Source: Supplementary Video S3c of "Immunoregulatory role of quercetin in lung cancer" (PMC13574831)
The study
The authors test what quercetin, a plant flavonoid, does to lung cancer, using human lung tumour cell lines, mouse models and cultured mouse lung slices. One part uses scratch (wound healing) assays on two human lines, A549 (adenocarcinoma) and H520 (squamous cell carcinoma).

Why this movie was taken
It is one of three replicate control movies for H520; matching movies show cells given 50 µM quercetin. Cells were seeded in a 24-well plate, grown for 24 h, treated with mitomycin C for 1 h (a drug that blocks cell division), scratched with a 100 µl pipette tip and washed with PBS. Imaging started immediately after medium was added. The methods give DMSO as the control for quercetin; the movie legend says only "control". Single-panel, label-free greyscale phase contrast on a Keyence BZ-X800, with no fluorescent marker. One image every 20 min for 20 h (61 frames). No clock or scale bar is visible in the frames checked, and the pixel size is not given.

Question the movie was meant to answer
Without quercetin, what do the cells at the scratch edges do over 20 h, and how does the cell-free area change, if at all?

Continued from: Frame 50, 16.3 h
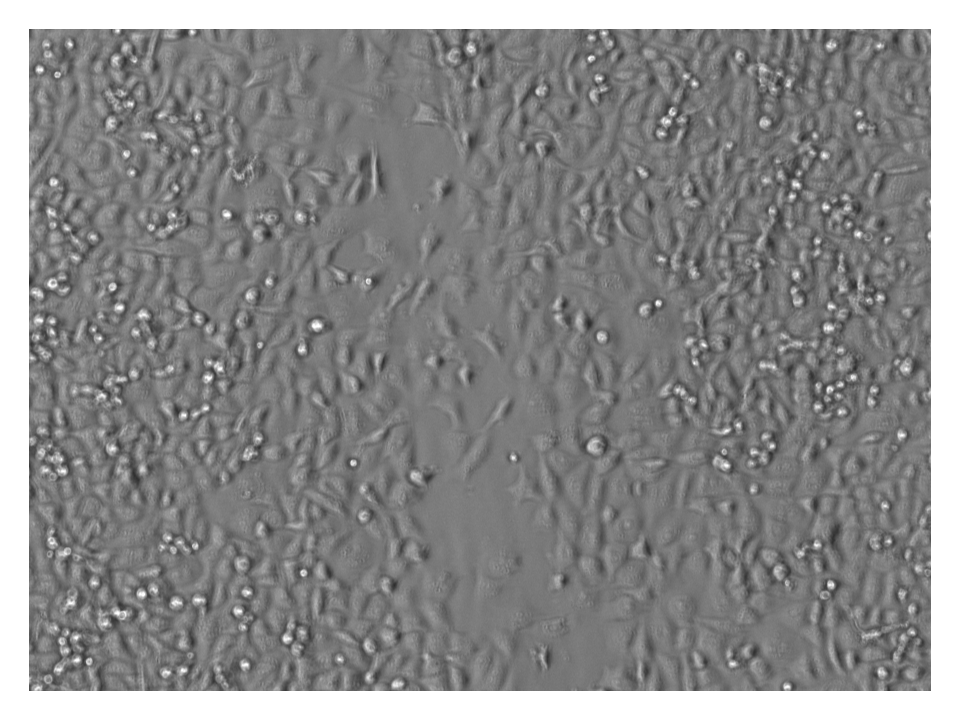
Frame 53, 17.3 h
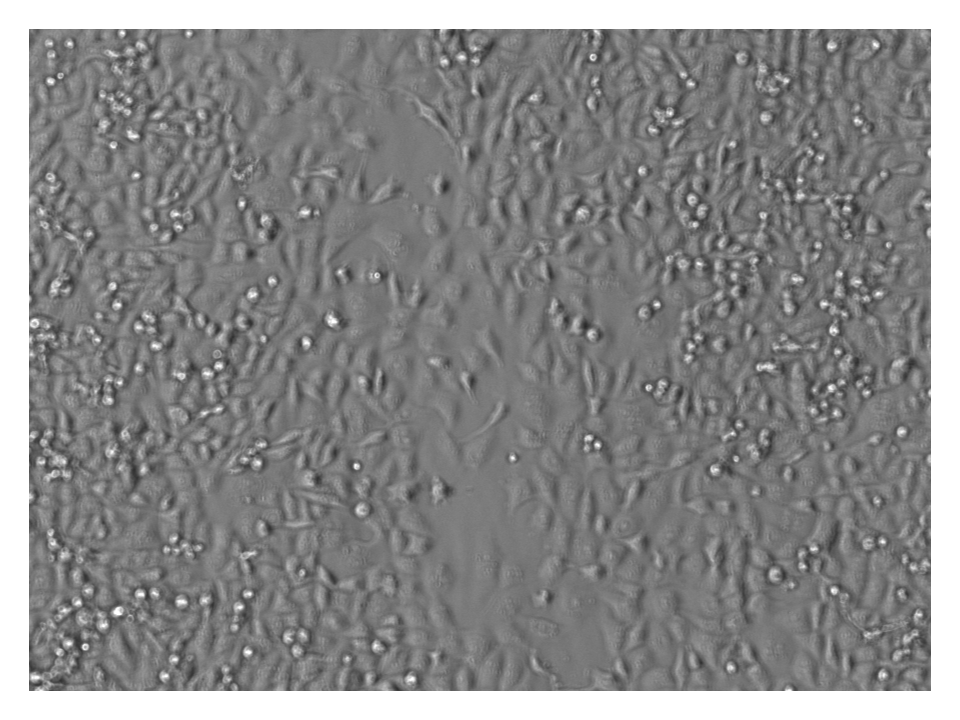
The H520 cells keep sealing the wound by flattening and stretching, furthest in its upper and middle parts; the lower gap shrinks too but stays the widest, and the tiny round bodies barely move. A flat cell just above the narrowest stretch widens its curved, thin front, and a nearby upright spindle becomes fan-shaped by 17.0 h, then leans into the gap. On the facing margin, a triangular edge cell draws out into a long spindle, with a thin process arching toward the other side. Actin-driven lamellipodia and adhesion turnover probably explain these shape changes. In the stranded group, the lower flat cell fades as it thins or moves off, so this link is still being remade. Lower down, a compact edge cell stretches, then shifts slightly into the gap.

The large bright sphere shrinks and roughens by 16.7 h, then breaks into a small cluster of bright bodies by 17.0–17.3 h. This favours death, perhaps apoptosis after mitotic arrest, although abnormal division remains possible. The bright sphere in the opposite layer turns lobed by 17.3 h, its fate still open.

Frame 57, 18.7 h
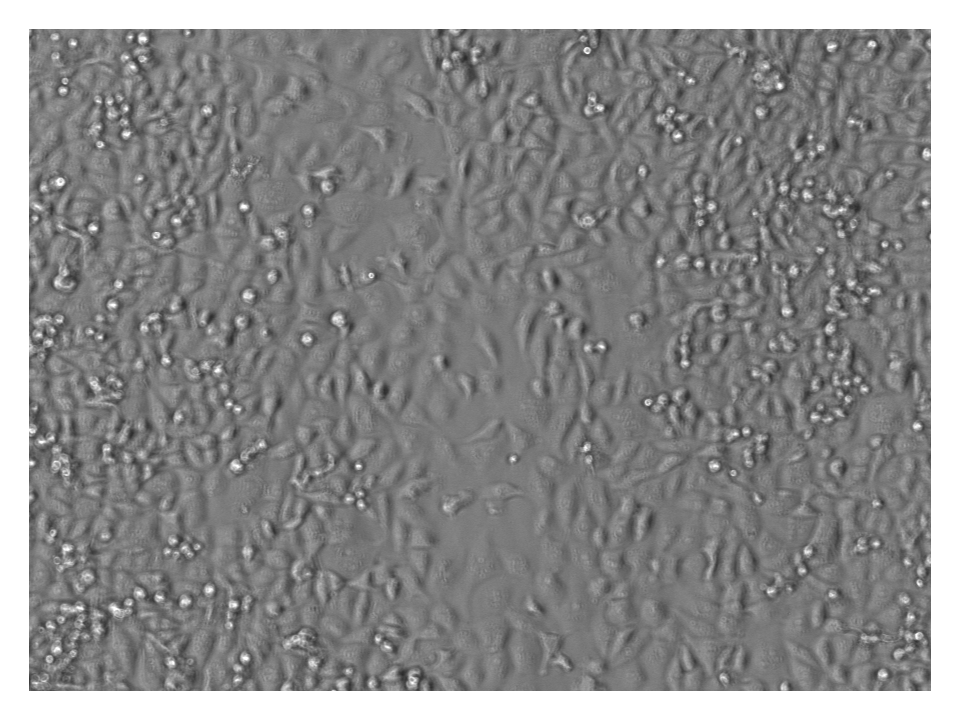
The H520 cells are now beginning to span the lower wound, the part that had lagged. A flat cell from one margin stretches into the gap by about 18.3 h, while a compact cell ahead of the other margin edges toward it, so by 18.7 h only narrow spaces separate them. The tiny round body beside them stays put, so this is real movement, probably lamellipodial spreading. Below them the gap narrows modestly but remains open. Just above, the former slender spindle gives way to angular cells with thin arms, continuing the remaking of contacts.

Higher up, the long margin spindle shortens and the broad flat cell shrinks back by 18.7 h, so sealing there is still reversible.

Two rounded cells near one margin break up abruptly between 18.3 and 18.7 h, into a ragged string and a cluster of small bodies. This suggests apoptotic fragmentation, possibly from mitomycin damage. In the facing layer, a long-rounded cell pinches into two bright, joined bodies by 18.3 h, which could be a late division or another death. The lobed sphere becomes rounder again without visibly dividing. It has been rounded for more than 7 h, so it is more likely a poorly attached, arrested or dying cell than one in normal mitosis.

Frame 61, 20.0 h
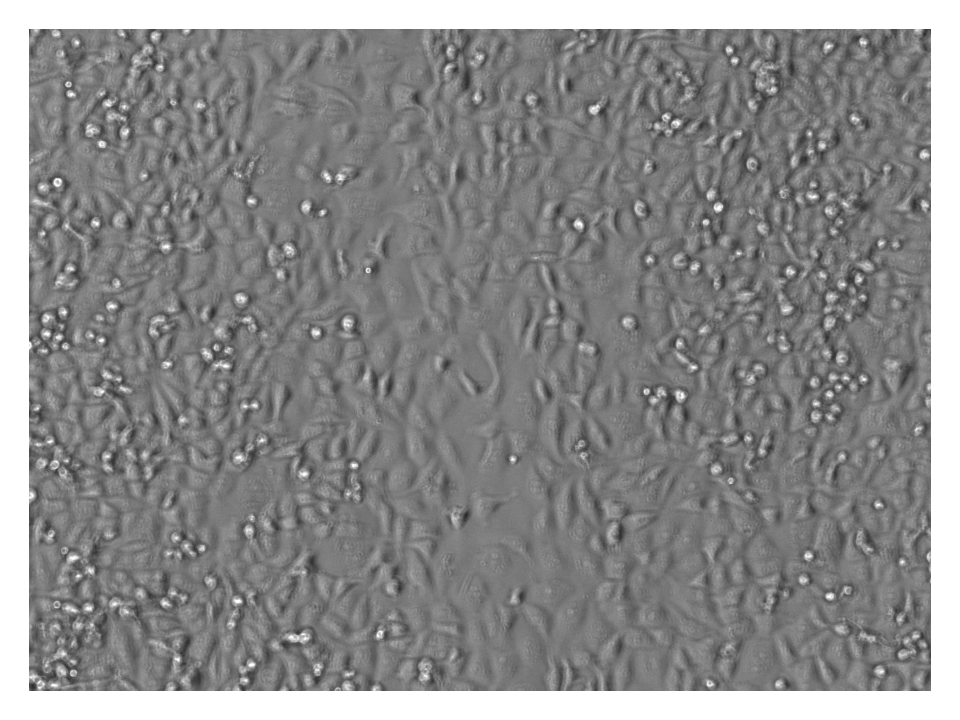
The H520 cells end the 20 h with the wound largely bridged but not fully sealed, closing the last spaces mainly by thinning out. In the upper wound, angular stray cells flatten or stretch from 19.3 h and fade among broad, thin neighbours by 20.0 h. Lower down, a thin curved outline appears by 19.7 h, probably the lamellipodium of a very flat cell, yet clear spaces remain there. The tiny round body in the lower wound stays put. Contacts are still changeable: two mid-wound spindles nearly meet end to end from 19.0 h, one bending into a hook by 20.0 h, and a stranded cell becomes compact.

Death continues behind the front. One rounded cell breaks into a string of bright bodies between 19.3 and 19.7 h, and a cell nearer the wound becomes lumpy, then clustered, suggesting apoptosis.

Overall, H520 cells without quercetin cover most of the gap through loose, reversible migration and spreading, with little visible help from division. This movie alone cannot show quercetin's effect.

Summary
H520 cells cover the wound by spreading, crawling and linking loosely, with little visible help from division. At 0 h the two ragged margins face an almost bare strip holding a few stranded cells. The layers tighten into a polygonal mosaic over the first hours, and by 2.7 h edge cells extend processes inward, probably through actin-driven protrusion and renewed integrin adhesion. By 6.3 h the gap is roughly a third smaller, with broad, flat cells at its borders.

Between 8 and 13 h the advance stays uneven: a cellular tongue breaks up, single cells leave the edge and crawl partly along the wound, and the stranded group branches. Total closure is nonetheless nearly steady, at about 5% of the original gap per hour, so about a third of the gap is left at 12.7 h. Fronts and strays meet locally around 16.3 h, and the lagging lower wound is spanned from about 18.3 h. At 20.0 h thin cells bridge most of the gap, but small spaces remain, while some rounded cells behind the front have fragmented.

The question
Without quercetin, edge cells on both sides spread and migrate inward, loosely and sometimes reversibly, and the cell-free area shrinks to small residual spaces by 20 h. The movie answers this clearly for direction and extent: compare 0.0, 6.3, 12.7, 16.3 and 20.0 h, with a nearly fixed round body in the lower wound as reference. It answers only partly for mechanism. Very thin edges blur the remaining area, and spreading cannot be fully separated from migration. One clear division occurred around 11.3–11.7 h; a few other rounded cells split into paired bodies that did not clearly respread. Mitomycin C can itself slow closure, as in dermal fibroblasts (PMC7529912), so this may not be the cells' full speed. One field gives no replicate variation: a companion control (S3a), from a wider start and in a denser layer, keeps about two fifths of its gap at 16.3 h, against about an eighth here. One quercetin movie (S4a) keeps about 70%, but its effect needs all the replicates.

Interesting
Stranded cells may act as stepping stones. They branch and narrow the mid-wound gap by 12.7–16.3 h, yet their contacts keep changing. Confidence is moderate that they add cover, low that they speed closure. More thorough washing or removing strays by laser, with E-cadherin imaging, would test this.

The sheet may close by thinning. Cells in the former gap look broader and sparser at 20.0 h than those behind, suggesting that area per cell rises as division is limited. Confidence is moderate, because some rounded cells may also respread. Nuclear and membrane labels, with cell area and density measured over time, would test it.

Some rounded cells fragment, notably at 12.3–12.7 h, around 17.0 h and at 18.3–19.7 h, one after more than 2.5 h as a sphere, whereas the cell that divided stayed round for only about an hour. This could be apoptosis, perhaps after mitomycin damage or mitotic arrest. Confidence is moderate for death, low for its cause. Caspase-3/7 and histone reporters, with and without mitomycin, would separate these, and would matter if quercetin also changes survival.

